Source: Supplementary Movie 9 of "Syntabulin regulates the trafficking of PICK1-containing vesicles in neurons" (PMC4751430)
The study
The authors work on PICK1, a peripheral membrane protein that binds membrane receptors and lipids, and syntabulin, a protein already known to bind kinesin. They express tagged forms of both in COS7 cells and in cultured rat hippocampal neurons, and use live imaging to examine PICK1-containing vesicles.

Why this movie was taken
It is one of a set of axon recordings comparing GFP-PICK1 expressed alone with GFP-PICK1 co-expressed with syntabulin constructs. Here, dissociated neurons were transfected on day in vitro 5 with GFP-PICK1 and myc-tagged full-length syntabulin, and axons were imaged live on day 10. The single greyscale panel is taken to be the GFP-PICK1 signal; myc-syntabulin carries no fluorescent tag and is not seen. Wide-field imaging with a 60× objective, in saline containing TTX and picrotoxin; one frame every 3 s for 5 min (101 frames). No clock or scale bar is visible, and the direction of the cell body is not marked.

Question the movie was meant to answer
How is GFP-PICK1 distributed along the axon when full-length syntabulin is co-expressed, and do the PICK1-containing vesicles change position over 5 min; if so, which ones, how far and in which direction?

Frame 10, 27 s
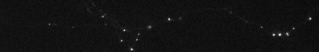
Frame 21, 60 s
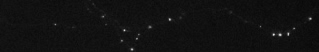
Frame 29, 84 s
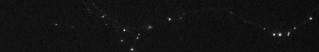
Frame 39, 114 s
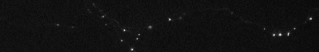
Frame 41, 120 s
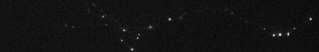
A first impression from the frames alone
The moving PICK1 carrier pauses for less time and runs farther after each meeting with another PICK1 carrier. Seen: the runner first hops about two spot widths onto a faint punctum and rests about a minute. It then runs to a second punctum and rests about 45 s, runs to a third and rests about 9 s, then leaves at once for the junction. Its signal grows at the later meetings while its holds shorten and its runs lengthen. Known: more engaged motors can lengthen runs and help overcome tethers. Inference: joining carriers may pool motors or adaptors, so a composite carrier escapes capture more easily. The smaller part that splits off later creeps and stops, which fits loosely. This is one carrier with three stops, so the trend may be chance or differences between sites.

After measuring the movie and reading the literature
Growing axon carrier shows no lasting pause trend
In one nerve-cell axon a PICK1-labelled spot moves stop-and-go and collects material from other spots, but its pauses shorten over only three stops before lengthening again, and a spot in another axon moved as freely without growing brighter.

The claim needs more than one carrier, a case without merging, and a view of the motors. Only the second could be tested, in one other axon, and it came out against the claim.

The movie shows one PICK1 spot moving in steps along one axon and stopping on three puncta already visible there. Drift, clipping, repeated frames and bleaching do not explain this. Two of three puncta leave with it: their sites fall from 124 to 6 and 157 to 16. The first site falls only from 96 to 53. The runner's signal is 205 alone, 302 on the first punctum, 341 on the second and 593 on the third. It drops to 228 in the first run; wider apertures keep the drop, so the first gain may not last.

One rule for stops and runs gives holds of at least 27, then 84, 66, 9 and 33 s, and runs of about 3, 14, 25 and 14 px. Thus the holds shorten over three of three meetings, but the next stop is longer and the run before it shorter, although the spot is then brightest. Three random holds fall in order one time in six; holds and runs together reach 0.029, but that pattern was picked after viewing and leaves out the fourth stop.

In the Syntabulin-Nt axon, one carrier's signal does not rise (136 early, 117 late). Its holds before the last are 3–18 s and its longest runs 23–34 px; it then stays stopped to the end. It passes bright puncta and leaves at its former brightness. This is a different construct and a single carrier, so it shows that growth is not needed, not that growth has no effect. The PICK1-alone axon has no runner to test.

I therefore favour ordinary stop-and-go anterograde transport, with pauses set by site or chance, and occasional pickup. Pickup is seen; motor pooling is untested. More or clustered kinesin-1 does lengthen liposome runs in vitro. The nearest axon study found that another vesicle makes pausing more likely without changing pause duration.

Figure 5A plots this runner; the text passages I read report distal transport but no pause, meeting or brightness analysis. Figure 4 and Supplementary Figure 2 show fixed neurons only. What is left is one example of a PICK1 carrier that collects two stationary puncta and later splits.

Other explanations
1) Merging pools motors or adaptors and shortens capture: about 8%. For: P2 and P3 signal left with the runner; added or clustered kinesin-1 lengthens liposome runs in vitro. Against: fourth stop; s11 carrier; GFP-PICK1 signal is not motor number. Untested: motors.
2) Random pause order (sub-case of the best reading): about 45%. For: P=0.167 for holds. Against: 0.029 with runs, selected after viewing.
3) Site differences (sub-case): about 35%. For: P3 had stepped about 4 px toward the runner at about 126 s, so it may be a weak hold. Against: one visit per site, untestable.
4) Puncta merely overlap: rejected for P2 and P3; open for P1.
5) Drift, bleaching, clipping or splice: under 2%. Focus change may affect signal at 117–156 s. The remainder, about 10%, is unresolved.

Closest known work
Nearest: PMC3103415 (opened in passages). STVs and PTVs, the latter linked to KIF5B by syntabulin, pause in axons for about 107 s on average. Presence of another vesicle raises the chance of pausing but not pause duration (101 vs 94 s; 100 vs 81 s). Same: stops at occupied sites. Differs: not PICK1. PMC4751430 (opened; source): same carrier and kymograph, no pause or merging analysis found. PMC11526910 (opened in passages): more or clustered kinesin-1 lengthens liposome runs in vitro. PMC7873188 (search abstract only): pauses at microtubule ends. Left as new: one example of a PICK1 carrier emptying two of three stationary puncta with roughly additive signal, then splitting.

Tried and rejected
First automatic track began on P1 instead of the runner and jumped to a bright neighbour at frame 88; replaced for frames 1–87. Motion blur as sole cause of the dimmer first run: rejected with wider apertures. Moving-spot detector: finds the runner (as 2 pieces) and 7–8 tracks in s11, but also 3–6 short tracks in s9; the s9 noise floor is very low and its kymograph shows only vertical lines, so I read these as background, without checking each one; the detector is therefore not used as a negative. Two right-hand spots hop 2–3 px in places with no meeting seen: too small to test the idea. Speeds in microns not used.

